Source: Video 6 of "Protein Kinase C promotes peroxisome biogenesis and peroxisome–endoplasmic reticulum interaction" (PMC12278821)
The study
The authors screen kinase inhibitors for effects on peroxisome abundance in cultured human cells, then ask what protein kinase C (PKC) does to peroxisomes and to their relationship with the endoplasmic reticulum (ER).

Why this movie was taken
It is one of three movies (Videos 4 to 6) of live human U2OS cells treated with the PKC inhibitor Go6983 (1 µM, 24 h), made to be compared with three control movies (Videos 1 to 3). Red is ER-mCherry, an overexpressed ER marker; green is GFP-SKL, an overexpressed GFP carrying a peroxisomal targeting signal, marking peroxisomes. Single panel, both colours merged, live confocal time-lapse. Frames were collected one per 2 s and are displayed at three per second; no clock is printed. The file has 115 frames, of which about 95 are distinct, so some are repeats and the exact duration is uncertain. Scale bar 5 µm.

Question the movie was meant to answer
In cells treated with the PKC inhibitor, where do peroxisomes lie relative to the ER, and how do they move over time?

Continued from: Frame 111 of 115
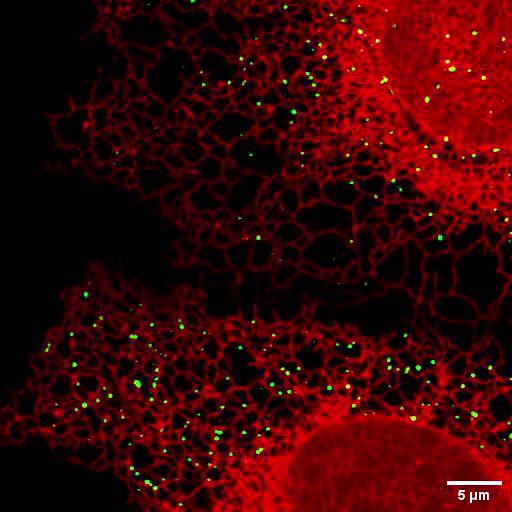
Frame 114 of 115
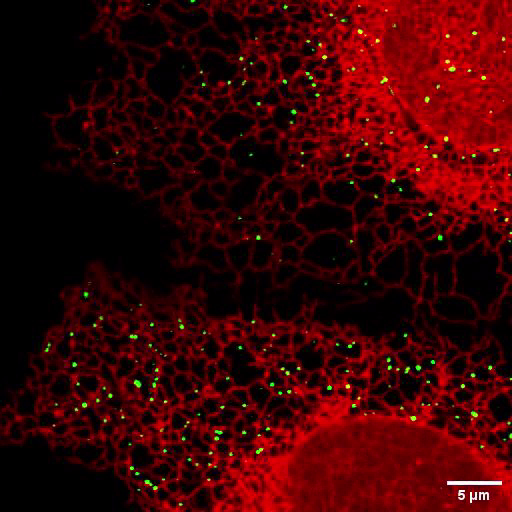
Neither the peroxisomes nor the ER visibly change over this interval. The peroxisomes inside wide gaps, which had just stepped out and returned, stay exactly where they were, and so do the thin peripheral tubules, so this is again probably one repeated image and not a pause, tethering or a response to Go6983.

The held positions leave the mixed picture intact near the end of the movie. In the upper cell, one peroxisome sits well inside a wide mesh gap and a dim one lies in another, while others rest beside tubules or over dense ER. Across the movie, some peroxisomes left visible ER, others reached it, and some kept their places as the mesh reshaped around them. Gap peroxisomes are nevertheless the minority: where ER is sparse, only about 3% of peroxisome positions lie more than 0.6 µm from in-focus ER, against 8-9% when the positions are moved at random by 1-2.5 µm. Peroxisomes therefore stay nearer the ER than chance here despite PKC inhibition, though nearness is not a tether, and perinuclear overlap remains ambiguous. Whether the inhibitor loosened contact or raised mobility can be judged only by counting both in control cells.

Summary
Peroxisomes in these two Go6983-treated U2OS cells share the cytoplasm with an ER that keeps remodelling. ER tubules shift junctions and redraw peripheral meshes at every image change, while the nuclear envelope holds its place and the dense perinuclear ER changes more slowly. Peroxisomes remain separate puncta, about 200 per image, and their mobility depends on place and on the individual organelle. Over the upper cell's central region, several stay within about half a micrometre from frame 1 to 114. Typical 2 s steps are about 0.13 µm in dense ER and 0.3 µm in sparse ER. In the upper cell's thin periphery, some sit beside tubules as the mesh changes, while others shift 1-2 µm, leave or reach visible ER (frames 26, 61, 81), or step out and back (71, 111). A few moves resemble short motor runs (41, 56): the clearest covers 1.8 µm in one interval, about 0.9 µm/s, above the 0.24 µm/s another study takes as microtubule-dependent (PMC5888202). Lower-cell clusters open into rows by frame 86, and most close pairs come apart. From other work, ACBD5-VAP tethers and microtubule motors could set this balance; neither is labelled here. The file shows 23 distinct images, each held for five frames, so at 2 s apart the movie spans about 44 s.

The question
Most peroxisomes in these treated cells lie on or close to ER tubules; a minority sit in mesh gaps half a micrometre or more from in-focus ER (frames 35, 41, 75, 114). Where ER is sparse, about 3% of positions lie more than 0.6 µm from it, against 8-9% for randomly shifted positions, so peroxisomes keep nearer the ER than chance. Those in gaps take larger steps, about 0.6 against 0.3 µm. Most movements are short, local and often reversing. Some peroxisomes stay beside tubules as the mesh changes, compatible with tethering (19, 31, 71), whereas others leave or reach the ER. The movie therefore describes position and short-range movement but cannot prove tethering or judge perinuclear contact. The companion movies show no consistent drug effect by these measures: control Video 3 gives similar distances (about 4%) and slightly larger steps (0.4 µm), while the enlarged Videos 2 (control) and 5 (treated), with about four peroxisomes each, suggest more gap peroxisomes and larger steps after treatment. More cells, matched for ER density, are needed.

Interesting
1. One bright peroxisome stays against the ER beside the lower cell's nuclear envelope in all 23 images, taking steps of at most 0.5 µm and never straying much over 1 µm. It could be tethered to perinuclear ER or caged by crowding. I am confident that it stays and unsure why. Tracking such peroxisomes after ACBD5 or VAP depletion would test this.

2. One peroxisome can be followed across a wide gap in the upper cell's periphery with no rival within 2 µm. It travels about 19 µm of path for 5.7 µm net. Its steps average 1 µm until it reaches a tubule at frame 81 and 0.5 µm afterwards, as ER capture would predict; it also dims in the last images, so it may instead be leaving focus. I am confident of the track, less so of the cause. Faster imaging in three dimensions, with and without ACBD5, would distinguish these.

3. Peroxisomes above the lower nucleus form a row at frame 86 that persists, loosely, for the last 10 s or so. They may share a microtubule or an ER boundary. My confidence is moderate for the row and low for the mechanism. Imaging labelled microtubules, then adding nocodazole, would distinguish these, allowing for its effects on ER.

